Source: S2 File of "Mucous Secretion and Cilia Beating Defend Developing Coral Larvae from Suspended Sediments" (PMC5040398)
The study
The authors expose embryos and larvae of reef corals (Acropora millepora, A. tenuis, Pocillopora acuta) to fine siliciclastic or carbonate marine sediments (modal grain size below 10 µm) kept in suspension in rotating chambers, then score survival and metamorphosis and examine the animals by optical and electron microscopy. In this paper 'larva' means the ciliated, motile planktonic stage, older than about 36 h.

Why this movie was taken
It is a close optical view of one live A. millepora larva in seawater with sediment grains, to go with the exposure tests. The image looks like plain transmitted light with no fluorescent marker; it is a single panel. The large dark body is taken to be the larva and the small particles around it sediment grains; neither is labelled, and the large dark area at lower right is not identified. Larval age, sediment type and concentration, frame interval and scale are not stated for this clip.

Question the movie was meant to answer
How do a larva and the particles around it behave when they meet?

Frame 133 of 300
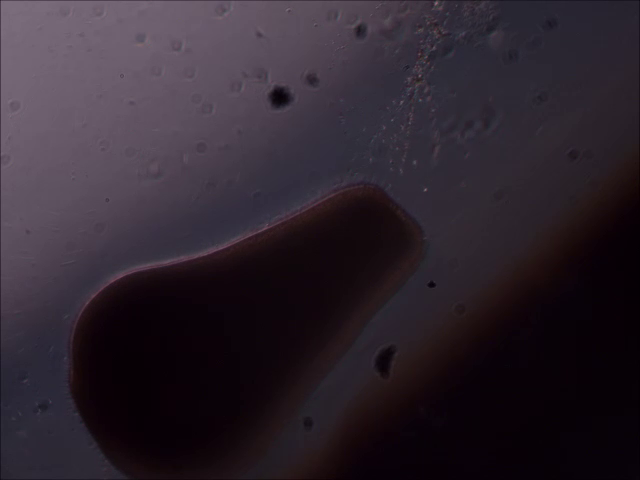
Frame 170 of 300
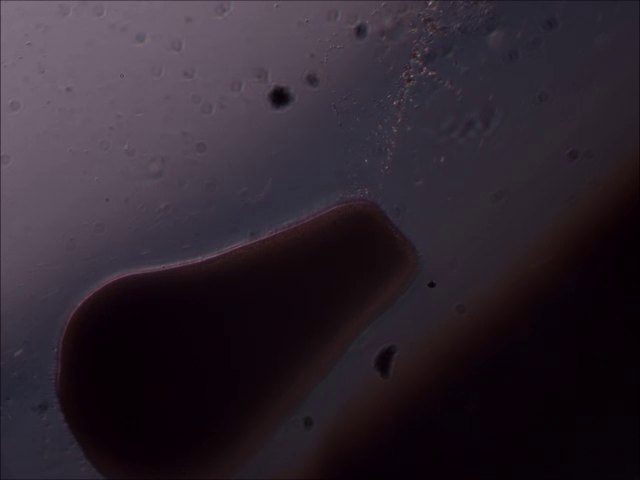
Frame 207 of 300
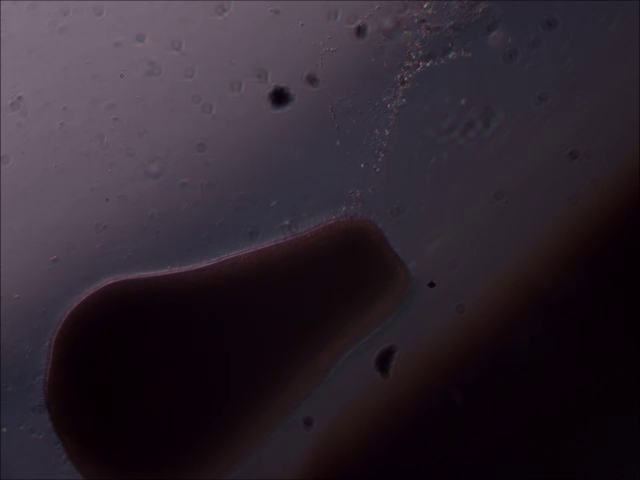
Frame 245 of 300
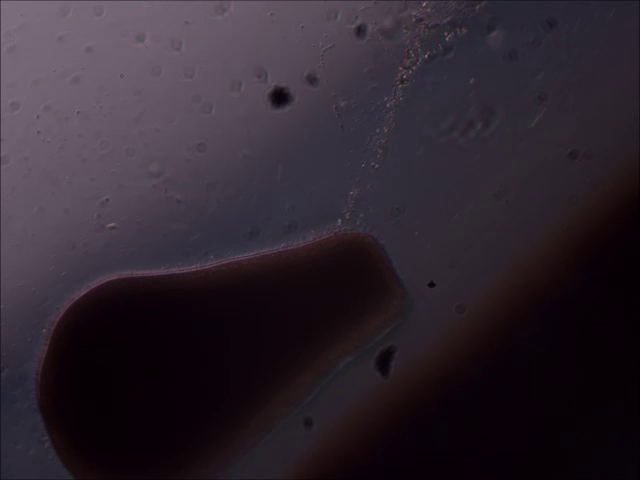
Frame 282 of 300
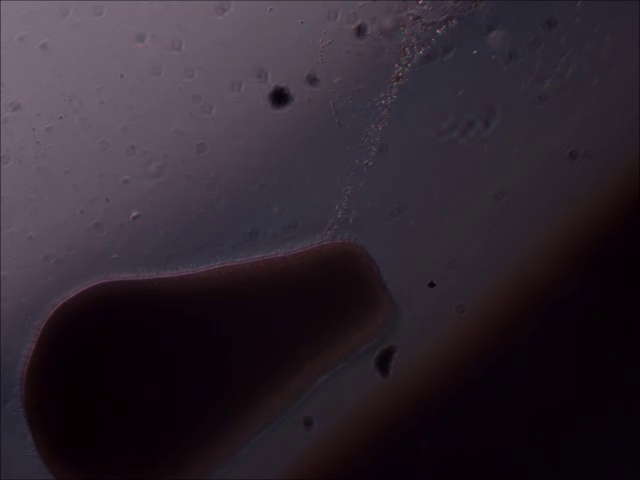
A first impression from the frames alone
The particle string lengthens at a fixed site on the body while its older part keeps its length. Seen: from about frame 170 the older beads keep their spacing, a short new column forms at the tapered end, and the foot stays at the same corner as the body moves ahead. By 297 the string runs continuously from the body to the older clump. Established: planula ectoderm contains mucus-secreting cells. Inference: a cohesive strand is paid out from, or assembled at, one site, so grains are exported along a line rather than shed over the whole surface. Ciliary currents converging at this corner could also add grains without local secretion; no thread is resolved.

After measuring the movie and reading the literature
Coral larva leaves a cohesive trail of grains
In one movie of one coral larva, the animal moves off from a string of sediment grains that holds together like a thread and gains length only where it meets the larva's narrow rear end; what binds the grains was not tested.

The binder, the site of any secretion and the purpose of the string could not be tested: there is one larva, one string, no stain and no control. The only other movie shows a cocooned larva.

What is seen is still clear. As the larva swims off, a string of sediment grains stays behind its narrow end. The recording is steady, though only about 80 of 300 frames are distinct. From frame 169 to 300, fifteen beads chosen only by position on the older string below its branch fit a turn with no measurable lengthening: scale 1.000, 95% interval 0.962-1.025. An imposed 10% stretch was read as 8.7%, so a few percent would escape me. Including the node and the swinging branch raises the value to 1.036 (0.988-1.099). The string bends; it is not a rod.

The new column lengthened from 21 to 74 pixels while the body withdrew 41. Away from the body, eight of nine beads held their distance from the column's top within 1.5 pixels; one slid by nearly 7. One bright clump began near the body surface and ended well out in the string, almost still in the lab. Off the string, five of 31 tracked grains moved more than 10 pixels, each its own way.

The first reader's fixed corner does not hold in outline. Attachment shifted from 6 to 17-27 pixels from the shoulder, with two feet for a while, and a fan of strands had earlier left the blunt end. Body rotation could explain part of the shift. The final string is two segments joined by a sparse link of about 35 pixels.

I infer a cohesive strand, probably mucus (about 0.75). Cilia may bring grains to the foot, since features slide that way along the flank, but the one grain I followed was lost before reaching it. A clump already on the slide may have started the string.

The source paper already attributes this clip to deflection and mucus production and prints a still of the fan; its other opened figures show survival and embryo cocoons. Lophelia larvae are reported to sweep particles along the body and trail a mucus string that particles stick to, whereas Orbicella larvae showed no mucus under sediment. What remains new is small: in this one Acropora larva, tracking shows a trail that keeps its length and grows at the body end, with a shifting attachment. Lectin staining during exposure in several larvae would be the next test.

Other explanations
1. One fixed secretion site paying out the strand (about 0.12). For: late growth is at the foot. Against: the attachment shifts 11-21 px in outline, two feet coexist, and an earlier multi-strand fan left the blunt end. Body rotation could mimic some of the shift, so it is not excluded.

2. Loose grains carried by a converging wake, no binder (about 0.1). For: flank features move toward the foot; 1 of 9 new beads slid. Against: 8 of 9 keep spacing, older beads fit one motion, a free side strand swings as a line, while 5 of 31 off-string grains moved over 10 px each their own way.

3. A sticky clump already on the slide, touched and drawn out (about 0.2 as how it began). For: the string runs into a clump at the upper edge, and its start is not recorded clearly. Against: the older part does not stretch later. Not excluded.

4. Drift, focus or tracking artefact (below 0.03). Against: static marks stay put and an imposed stretch is detected. Focus changes before about frame 130, so measurements use frames 169-300.

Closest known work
Nearest, PMC4100773 (opened), Lophelia pertusa larvae: cilia swept particles along the body sides to the mouth, and swimming larvae produced a mucus string to which particles adhered; no ingestion of strings seen. It cites Caryophyllia smithii larvae trailing mucus strings from the oral pole (original not opened). Same: trailing particle string from a swimming coral larva. Left as new: an A. millepora case with sediment, bead tracking showing a near-constant-length trail extended at the body end, and a shifting, at times multiple, attachment.

PMC5040398 (source, opened): same clip, already attributed to mucus.

PMC11207144 (opened in part): Orbicella faveolata larvae showed no mucus during or after sediment exposure, a contrary result.

PMC5345069 (opened in part): A. tenuis; cites the source paper for embryo mucus.

PMC13245902 (opened in part): A. millepora shape and cilia; no mucus string in the passages returned.

PMC4740404 (abstract only): adult Lophelia mucus.

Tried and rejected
First strain fit included the swinging branch (1.013, residual 5 px; its end-to-end bead pair 123.7 to 142.8 px, one of the pair on the branch). The motion-filtered fit could favour coherence; the position-only fit replaces it as the main number. The y>=80 cut-off that leaves out the node was set after seeing the branch; with y>=65 scale is 1.036 (0.988-1.099). Back-tracking beads to their origin locks onto surface texture. Horizontal band profile for the foot was confused by flank features; arc-length kymograph used. 'ctrl_static' in a check was a moving grain and is not a control. Foot shift is in outline coordinates and body rotation could contribute.

